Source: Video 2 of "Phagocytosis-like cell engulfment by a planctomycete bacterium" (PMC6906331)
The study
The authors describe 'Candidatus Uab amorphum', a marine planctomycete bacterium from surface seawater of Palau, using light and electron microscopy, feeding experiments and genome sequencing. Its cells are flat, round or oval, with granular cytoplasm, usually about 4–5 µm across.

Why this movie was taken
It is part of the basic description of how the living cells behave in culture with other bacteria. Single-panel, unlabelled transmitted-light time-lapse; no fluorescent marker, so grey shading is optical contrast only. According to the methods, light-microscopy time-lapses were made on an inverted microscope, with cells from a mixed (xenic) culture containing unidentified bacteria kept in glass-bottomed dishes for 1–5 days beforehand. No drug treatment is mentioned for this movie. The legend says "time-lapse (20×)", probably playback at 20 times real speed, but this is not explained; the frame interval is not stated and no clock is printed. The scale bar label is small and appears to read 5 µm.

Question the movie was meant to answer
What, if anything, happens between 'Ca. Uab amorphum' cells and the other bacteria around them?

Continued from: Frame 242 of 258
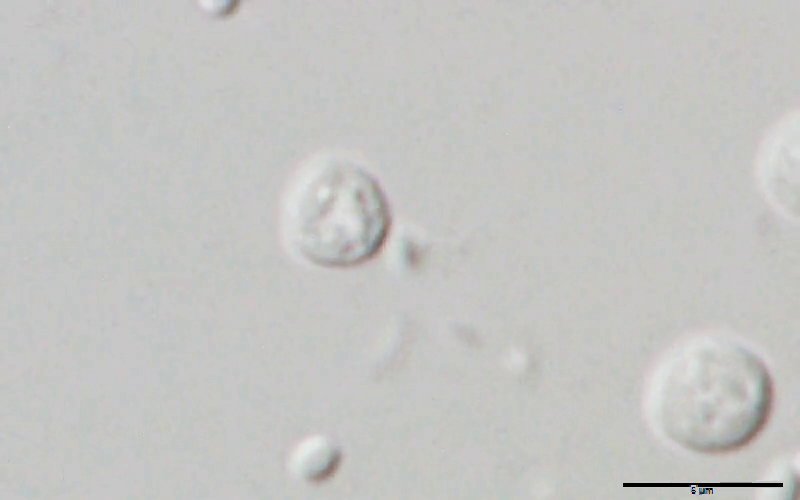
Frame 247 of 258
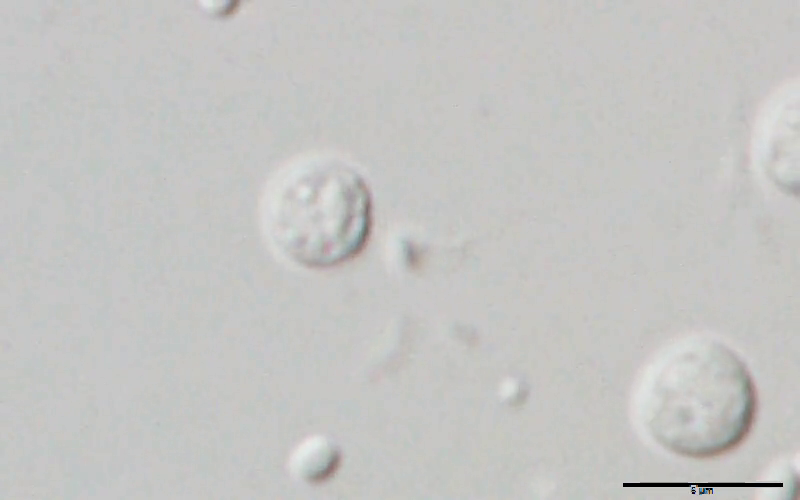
The cell that closed over the rod, probably 'Ca. Uab amorphum', now glides freely away from the stationary bacterium. Front and rear margins both advance about 0.4–0.6 µm, so the whole cell moves rather than stretching, and the front covers about 0.13 µm per frame, against about 0.05 just before the neck parted. Release from adhesion may explain this, but the front was already speeding up while the neck still held, so the parting need not be the cause. The cell stays nearly round, consistent with local tension being gone. The bacterium and its faint strand stay in place as the gap widens. The motor remains unseen.

Inside, the branched pale area breaks up around frames 244–245 into small rounded bodies beside a longer pale patch. The branched form was therefore transient; vacuoles, folds or prey remnants could produce this pattern. No rod emerges.

The neighbouring large cell glides about 0.4 µm and the partly visible one nearly 0.8 µm, so movement is general in these cells and not a sign of recent feeding. Neither captures anything.

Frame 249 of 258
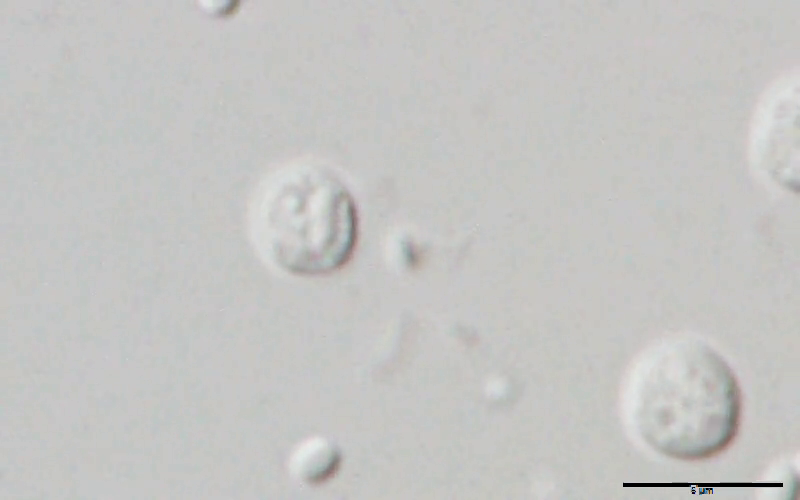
The cell that closed over the rod, probably 'Ca. Uab amorphum', keeps gliding away from the stationary bacterium at about 0.2 µm per frame, its fastest movement since it took the rod. It covers roughly 0.4 µm in two frames and stays nearly round, while the bacterium it covered and left remains in place.

Inside, the longer pale patch sharpens into a bar nearly 2 µm long, and granules beside it form a curved ridge. The bar is close to the captured rod's length, so it could be prey in a compartment, but a vacuole or a fold would look the same, and earlier shapes here did not last.

The neighbouring large cell also glides about 0.4 µm and narrows slightly as small pits spread through its smoother interior, again without capture. The small loose body drifts back and forth and blurs, probably moving through focus by Brownian motion or swimming, and meets neither cell.

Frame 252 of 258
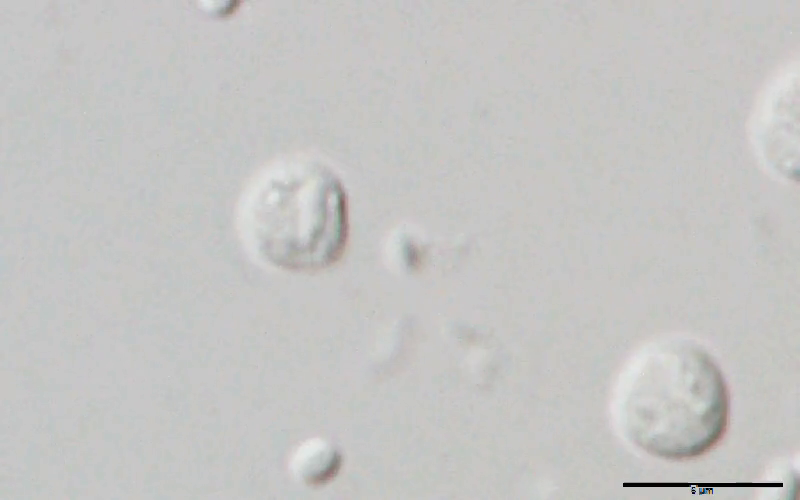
The cell that closed over the rod, probably 'Ca. Uab amorphum', keeps gliding away from the stationary bacterium, slower at about 0.1–0.15 µm per frame, and carries a pale bar roughly 2 µm long with it. The bar keeps its length and orientation in all four frames, while the curved ridge beside it breaks into small bright granules. A structure that holds together as its surroundings rearrange could be the rod in a compartment, but an elongated vacuole or a fold remains possible, and the interval is short. The trailing margin straightens alongside the bar, as if the pliable envelope were pressed over something stiff, though drag or turning could also flatten it.

The neighbouring large cell glides about 0.4 µm as its scattered pits give way to a smoother pale area with a few pits, again without capture. The loose body sharpens and then almost fades, so it is moving through focus rather than being taken up; no large cell is near it.

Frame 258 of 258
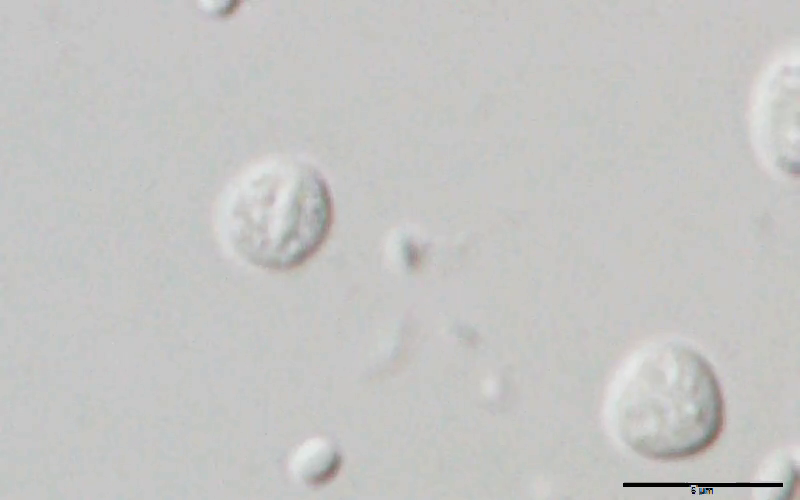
The cell that closed over the rod, probably 'Ca. Uab amorphum', glides another 0.5–0.6 µm from the stationary bacterium and still carries the pale bar. The bar has now lasted about ten frames, longer than most earlier internal shapes, and tilts slightly as granules and pits spread on both sides. It could be prey in a compartment, but it also narrows and loses sharpness, as a fold or vacuole might. The trailing margin rounds again by about frame 256 with the bar still present, weakening the earlier suggestion that something stiff was flattening it.

The neighbouring large cell shifts about 0.2 µm and broadens at one side, without capture. The loose body wanders through focus, away from the large cells.

The movie ends with one rod held, probably enclosed and never seen leaving, while its stationary partner, covered for much longer, lies free in its original place. This supports phagocytosis-like uptake by a pliable envelope, and shows that being covered does not always mean being eaten; confirming a sealed compartment or digestion would need sectioned cells or labelled prey.

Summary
The large cells, probably 'Ca. Uab amorphum', glide over glass within a pliable envelope that bends around objects and recoils. One enters from about frame 51 and passes a tilting bacterium (frames 67–80), which touches it briefly and is gone by frame 95. It then meets a central pair: a compact bacterium that never moves and a mobile rod about 2 µm long. It slows, spreads over the stationary partner and keeps contact with the rod (frames 80–115). Its margin closes over the rod from about frame 121, and a pale bar lies just inside the edge at frames 133–144, with pieces to about 151.

The cell then reshapes strongly, forming a transient knob (frame 196). As it withdraws, one corner stays joined to the stationary partner (frames 200–238), parts from it around 239–240, and the cell glides away. It ends carrying a pale internal bar (frames 248–258). Its neighbours glide and rearrange internally without visible capture. The motor is unseen, and no elapsed times can be given because the frame interval is unstated.

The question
The movie answers this partly. A large cell makes lasting contact with a rod and probably engulfs it, a phagocytosis-like behaviour. Frame 94 shows the rod held along the indented margin, frames 121–142 the closure. When the cell leaves, only the stationary partner remains, so the rod went with the cell, left unseen or was destroyed. The bar at frames 248–258 has a similar length but may be a vacuole or a fold.

Uptake is not proven. The focus shifts between frames 142 and 146, just as the rod fades, so its final disappearance is partly optical. A sealed compartment, killing and digestion are not shown, and this is one event. Other work describes phagocytosis-like uptake of prey by this species (PMC11481906), and a companion movie shows fluorescent E. coli signal within such cells, which makes uptake the most likely reading here.

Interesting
First, the body left behind is almost certainly the original stationary bacterium: it matches in place and form, and its contrast can be followed throughout, even under the cell. It was covered for over 100 frames and not carried off, although this species is reported to engulf apparently every bacterium it meets on a surface (PMC11481906). Firm attachment to the glass may have protected it. Prey of known adhesion would test this.

Second, the cell's corner was drawn into a neck at this bacterium and recoiled when it parted (frames 200–242), suggesting real adhesion and an envelope under tension. I am fairly confident of the adhesion; whether it was a failed capture is a guess. A membrane dye would help.

Third, gliding quickened around the parting (frames 239–249), but the front was already speeding up from about frame 230, and neighbours also moved. Release from adhesion is therefore only one possible cause. Traction measurements, or surfaces of differing stickiness, would test it.

